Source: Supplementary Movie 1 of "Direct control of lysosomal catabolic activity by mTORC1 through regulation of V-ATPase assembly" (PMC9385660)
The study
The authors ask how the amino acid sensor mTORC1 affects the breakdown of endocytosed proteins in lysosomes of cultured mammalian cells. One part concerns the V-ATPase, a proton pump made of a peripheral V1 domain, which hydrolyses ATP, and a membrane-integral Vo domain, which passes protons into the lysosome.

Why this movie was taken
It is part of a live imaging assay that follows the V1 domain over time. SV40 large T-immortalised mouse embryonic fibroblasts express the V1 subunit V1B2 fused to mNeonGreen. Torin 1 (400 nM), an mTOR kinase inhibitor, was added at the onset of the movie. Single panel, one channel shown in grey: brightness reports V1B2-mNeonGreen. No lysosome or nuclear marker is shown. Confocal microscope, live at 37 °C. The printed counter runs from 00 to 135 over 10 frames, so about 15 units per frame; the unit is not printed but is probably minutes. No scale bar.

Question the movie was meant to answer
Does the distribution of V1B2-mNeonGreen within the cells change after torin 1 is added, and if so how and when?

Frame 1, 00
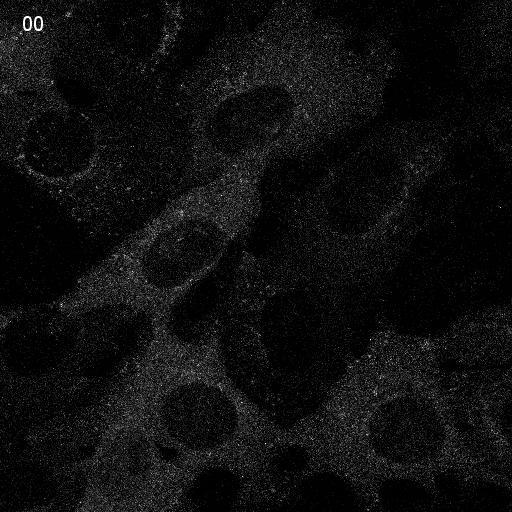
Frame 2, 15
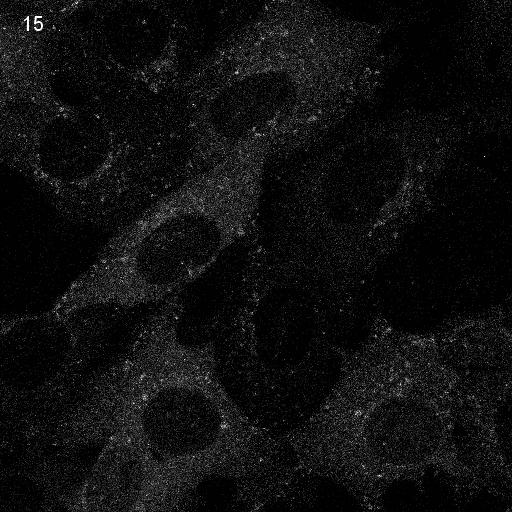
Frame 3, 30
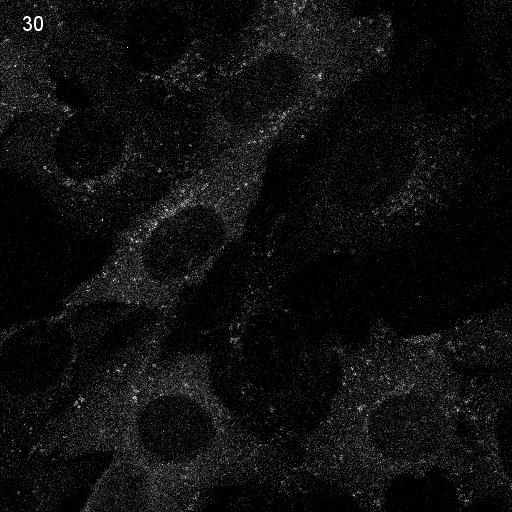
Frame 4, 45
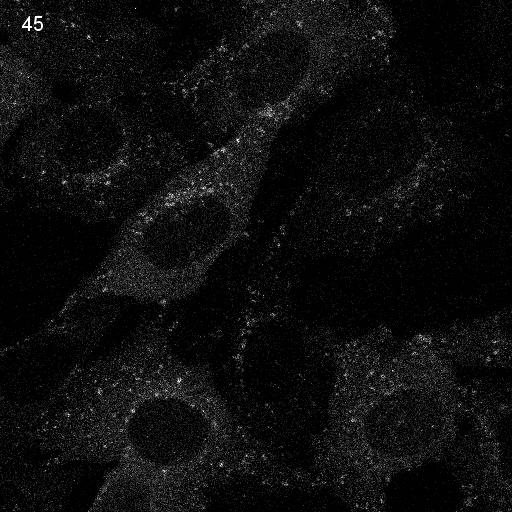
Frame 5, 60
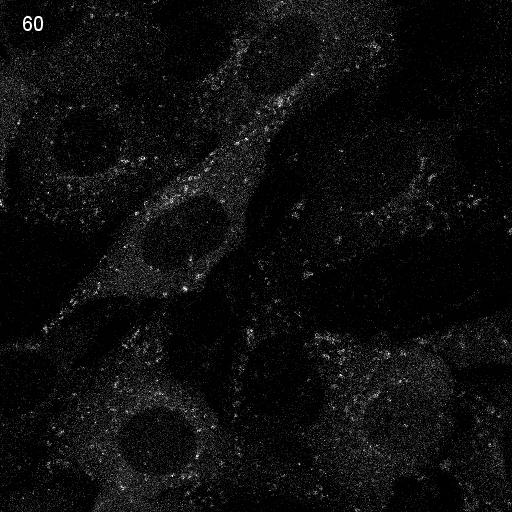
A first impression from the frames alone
V1 relocation begins within one interval but keeps growing for the whole movie, with no clear plateau. Frames: bright cells are nearly smooth at 00, small V1B2 dots stand out by 15, rows form beside nuclei by 30, and dots look most numerous or brightest at 120-135. Knowledge: torin 1 blocks mTOR kinase within minutes, while TFEB-driven synthesis generally takes hours. Inference: one fast docking step would be expected to saturate, so the long rise suggests a slow limiting step (release of V1 from a chaperone or an inhibited state, Vo becoming available, a gradual fall in cytosolic amino acids or lysosomal change) or a second phase that uses new protein. The counter unit is only presumed to be minutes.

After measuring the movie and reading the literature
Pump parts dock on lysosomes for two hours
After the growth-control kinase mTOR is blocked, pieces of the lysosome's proton pump start gathering in lysosome-like dots within about 15 minutes and keep accumulating, more and more slowly, for about two hours, a time course the source paper already plots.

V1 is the detachable half of the lysosomal proton pump. When mTOR kinase is blocked with torin 1, V1 gathers on lysosomes. The first reader noted that this starts within one 15-unit interval and keeps growing to the end, and inferred a slow limiting step or a second phase using new protein.

What could not be tested comes first. The movie has no vehicle or cycloheximide arm and no lysosome marker, and single lysosomes were not tracked. Cause and limiting step are therefore untested here.

The observation holds for the field. Strong spots rise from 38 to 311, against 6 to 56 in shuffled images, and threshold-free contrast from 0.136 to 0.381. Contrast rises over the movie in 49 of 49 tiles, in the first interval in 35 of 49, and late (75/90 to 120/135) in 40 of 49. Single cells are weaker: the first step is up in 3 of 4 but clear in none, and the late rise is clear in 2 of 4; the central cell is nearly flat around its nucleus after 75. The rise slows, with about 80% done at 90, and the last step is close to zero. 'No clear plateau' is fair; 'still rising at 135' is not shown. In the restimulation movie the same measure falls and flattens, so it can detect a plateau.

The interpretation is half right. A slow step is reasonable, but a long rise does not argue against a single step: the paper's Fig 4d, read by eye, fits one exponential with tau about 61 min. The movie gives a longer, poorly bounded tau of 165 +/- 42, and leaving out clustered lysosomes lengthens it to 232, so my clustering explanation failed and the difference is unexplained. Voa3 per lysosome is flat in most of 12 fields, which weakens limitation by Vo supply, although membrane Vod1 is non-significantly higher. DMXL1/2 loss blocks recruitment. TRiC binding changes reciprocally on amino acid removal and return. Release from TRiC and assembly-factor delivery are candidates only. Cycloheximide was found only for DQ BSA degradation, so a synthesis-dependent late part is not excluded; nor is averaging of fast, asynchronous lysosomes.

The paper already plots this: Fig 4d to 120 min and Supplementary Fig 4d for 12 fields to 135 min, all rising, about three flat late. Rapamycin images show no rise. Later work reports V1B2 and Wdr7 accumulating with similar kinetics. Only a rate estimate is left as new. The finding is real and known; interest is low.

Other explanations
1. Fast but asynchronous switching of lysosomes or cells, averaged into a slow curve: about 15%. For: field spread in Supp Fig 4d; different cell shapes, left cell rising late. Against: the rise is spread over 49 of 49 tiles and Fig 4e shows a shift of the whole lysosome distribution at 1 h. Needs single-lysosome tracking; 15-unit frames are too sparse.
2. Second phase with newly made protein (TFEB): about 12%. For: late rise in 40 of 49 tiles; fields V, X and XII of Supp Fig 4d climb late. Against: no acceleration in this field; total light falls, though bleaching could hide synthesis. The cycloheximide result concerns DQ BSA degradation, not V1 docking, so this is not formally excluded.
3. Artefact (focus, bleaching, clustering, cell movement) as main cause: about 3%. Against: scaled and null-subtracted measures, trimmed measure still rises 0.107 to 0.328, 12 of 12 fields in the paper, rapamycin images without a rise. No vehicle movie was available.
4. Vo supply limiting: about 5%, disfavoured by Supp Fig 4e, with the exceptions named above.

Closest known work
PMC9385660 (source, opened): same cells, drug, dose, reporter and time grid; the continuing rise is plotted. Left as new: only a rate estimate and the remark that no clear early plateau is reached.
PMC13534531 (opened, passages; EMBO J 2026): torin-induced V1B2 and Wdr7 accumulate at lysosomes with similar kinetics; Wdr7 loss stops V1B2 recruitment. Same phenomenon, with the assembly factor; its figures were not viewable, so its plateau was not checked.
PMC12332402 (opened, passages): fly RagA-GDP breaks CCT-V1 binding and promotes assembly; no live V1 kinetics seen.
PMC11151095 (opened, passages): gradual V1G1 recruitment to new endolysosomes; torin has no effect in NRK cells, which limits generality.
PMC12527914 (opened, passages): mRAVE assembles V-ATPase after proton gradient loss; different trigger.

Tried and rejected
Low-threshold spot counts are mostly noise (null 280-541 of 427-712). First script returned nothing and was rewritten. Spliced or repeated frames: no sign (consecutive correlations .65 falling to .41). Saturation at most 0.01% of pixels. About a quarter of pixels are clipped to zero, so only trends are used. My earlier idea that lysosome clustering in cell tips lengthens the movie's tau was tested and came out against: removing the most clustered 5% lengthened tau (165 to 232). Per-cell curve fits are inconclusive. Hand-placed regions include some neighbouring cell area; tiles do not follow moving cells and are not independent. Fig 4d and Supp Fig 4d values are by eye.

